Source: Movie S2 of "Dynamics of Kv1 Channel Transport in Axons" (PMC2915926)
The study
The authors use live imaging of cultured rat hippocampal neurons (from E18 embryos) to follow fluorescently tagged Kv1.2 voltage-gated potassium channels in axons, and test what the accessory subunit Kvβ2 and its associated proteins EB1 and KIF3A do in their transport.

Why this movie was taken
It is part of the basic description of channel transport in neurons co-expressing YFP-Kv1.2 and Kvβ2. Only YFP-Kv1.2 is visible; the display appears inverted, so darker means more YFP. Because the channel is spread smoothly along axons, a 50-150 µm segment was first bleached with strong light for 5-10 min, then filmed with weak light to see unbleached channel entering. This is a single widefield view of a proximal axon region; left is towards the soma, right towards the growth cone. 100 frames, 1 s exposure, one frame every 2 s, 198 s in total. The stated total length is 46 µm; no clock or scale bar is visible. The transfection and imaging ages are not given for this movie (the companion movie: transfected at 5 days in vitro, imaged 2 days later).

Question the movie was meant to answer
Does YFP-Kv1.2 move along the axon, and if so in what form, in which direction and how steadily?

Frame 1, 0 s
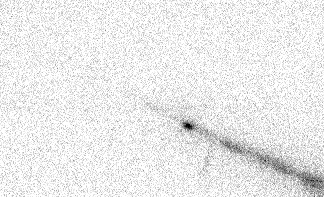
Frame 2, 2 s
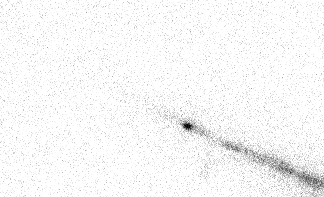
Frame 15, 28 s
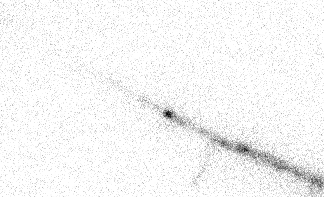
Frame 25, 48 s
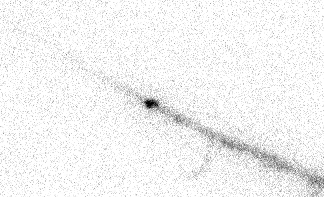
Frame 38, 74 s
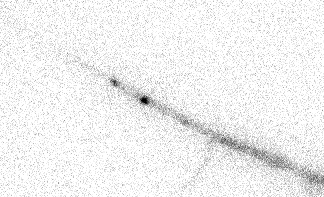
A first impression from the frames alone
The step in smooth Kv1.2 signal stays at the stronger carrier as that carrier advances. Seen: in most sampled frames the shaft is denser on the growth-cone side of the stronger carrier than on its soma side. This holds although the carrier moves roughly 11 µm or more somaward over the movie (if 46 µm spans the field). A fixed barrier would leave the step behind, and free membrane diffusion would give a gradual profile unrelated to one carrier. Inference: the carrier may ride at the front of an advancing tubule or smooth internal membrane. It may instead leave channel behind by fusion, or plug a thin axon so that smaller carriers queue behind it. Chance alignment with a broad diffusive gradient remains possible, and display rescaling limits intensity comparisons.

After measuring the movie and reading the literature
Smooth channel edge only loosely follows moving carriers
As potassium channel refilled one bleached axon, the shaft was usually denser behind the brightest soma-bound carrier than ahead of it, but for about 40 seconds the edge sat at a second, weaker carrier, and recovery spreading in from the bleach border explains much of the pattern.

The first reader noticed that the shaft is fainter on the soma side of the bright Kv1.2 carrier and denser on its growth-cone side, and that this border seems to advance with the carrier. In this one axon the contrast is real, but the border does not stay at that carrier, and its cause is untested.

I straightened the axon and tracked both carriers; the stronger travels 11.5 µm somaward. The display is rescaled and much background clipped, so I used a clipping-aware estimate in noise units. The shaft was denser behind the stronger carrier in 29 of 30 time blocks, but clearly so (above 0.4) in 22 of 30. From 56 to 104 s it was 0 of 6, while the weaker carrier that had just left it had a clear step in 5 of 5. That gap argues against a lopsided halo.

Several measurements speak against a tight link. Positions away from any carrier also show contrast, sometimes more. A freely fitted step correlates only 0.20 with the stronger carrier after drift is removed, and curves without a step fit better in 12 of 16 blocks. The shaft was already brightening before carriers arrived, enough to predict most of the gain. In favour, a path handed from the weaker to the stronger carrier gives 0.80. It beats permuted paths even when the hand-over time is searched, but only at P=0.03 once fixed brightness along the axon is allowed.

The paper supplies the simplest cause. Fig. S1A shows the bleach border crossing this field, with bright shaft beyond, so channel should spread in from the side the carriers come from. I favour this recovery front over an uneven shaft at about 60%. It does not readily explain the drops at paused carriers or the fitted edge falling back when the weaker carrier leaves; a pulled tubule or a train of small carriers would, at about 27%. Deposition is unlikely: the stronger carrier does not dim, and the weaker one dims but leaves no lasting step. Plugging is unlikely too.

Fig. 1C displays the border; the full text never mentions it. None of four other retrograde kymographs in Fig. S1 shows an evident moving edge, and Movie S1 is not a matched test. Motor-pulled ER tubules and tubulo-vesicular carriers are known in axons. Unclipped data and a membrane marker would decide it.

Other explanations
1. About 27%: Kv1.2-bearing tubule(s), or a train of unresolved small carriers, with bright carriers at the front. For: 5 of 5 blocks at 62-104 s have the larger step at the leader; the leader emerges from the stronger carrier at about 56 s and a denser plateau spans the two; the fitted edge falls back from 114 to 134-138 after the leader leaves, which a one-way front should not do. Against: one axon, path chosen post hoc, no tubule resolved, passage timing not specific, step-free curves usually fit as well, no marker.
2. About 6%: deposition by fusion or leakage. For: the leader's total signal falls from 3.3 to 2.2 SD between 88-102 s and 142-170 s (shaft background not subtracted and falling along its path, so loss is not proven). Against: in that run it leaves no lasting step (0.13 against 0.12 expected); the stronger carrier does not dim (4.9 to 5.9).
3. About 4%: the stronger carrier plugs a thin axon. For: a faint distal track seems to join it near frame 61 (by eye). Against: the plateau lies ahead of it at 62-104 s and the leader came out somaward.
4. About 3%: imaging artefact. Clipping exaggerates contrast. A lopsided halo is unlikely: the same carrier has a step above 0.4 SD in 0 of 6 blocks at 56-104 s.
A fixed feature near position 120, where both the leader's pause and the final pause lie, belongs to the leading explanation; allowing fixed profiles halves the moving step.

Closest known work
PMC2915926 (source, opened): same movie; its kymograph displays the border but only puncta are analysed.
PMC7025499 (opened, passages), nearest for mechanism: review; dynein or kinesin can move ER tubule tips along axonal microtubules, and EB1 links ER tips to growing microtubules. Differs: no Kv1.2, no bleach edge, no hand-over between puncta.
PMC4031619 (opened, passages): BACE1-YFP in tubulo-vesicular carriers both ways in hippocampal axons, vesicles emerging from a larger stationary structure. Differs: no shaft edge moving with a carrier.
PMC5576921, PMC11338522 (abstracts only): axonal ER tubules. PMC7105375 (abstract only): actomyosin control of axon diameter, background to the plug idea.
What is left as new: an uncommented smooth Kv1.2 edge that sits at one carrier, then another, in one axon. Ten searches found no such report, which is weak evidence of absence.

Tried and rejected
Single-diffusion simulation: poor fit, best D at the edge of the range, so proof neither for nor against diffusion. Flexible polynomial background (30 terms): strong-carrier step 0.15 SD, not best at zero offset; other offsets fit better. In the same model, an extra plateau between the carriers is 0.39 SD at 56-102 s and -0.09 later. Passage-time alignment: no specific locking. A path that always follows the leader: 0.05-0.15 SD, i.e. the edge does not stay with the leader. Movie S1: not a matched control. Lopsided halo: rejected. Duplicated frames: none.

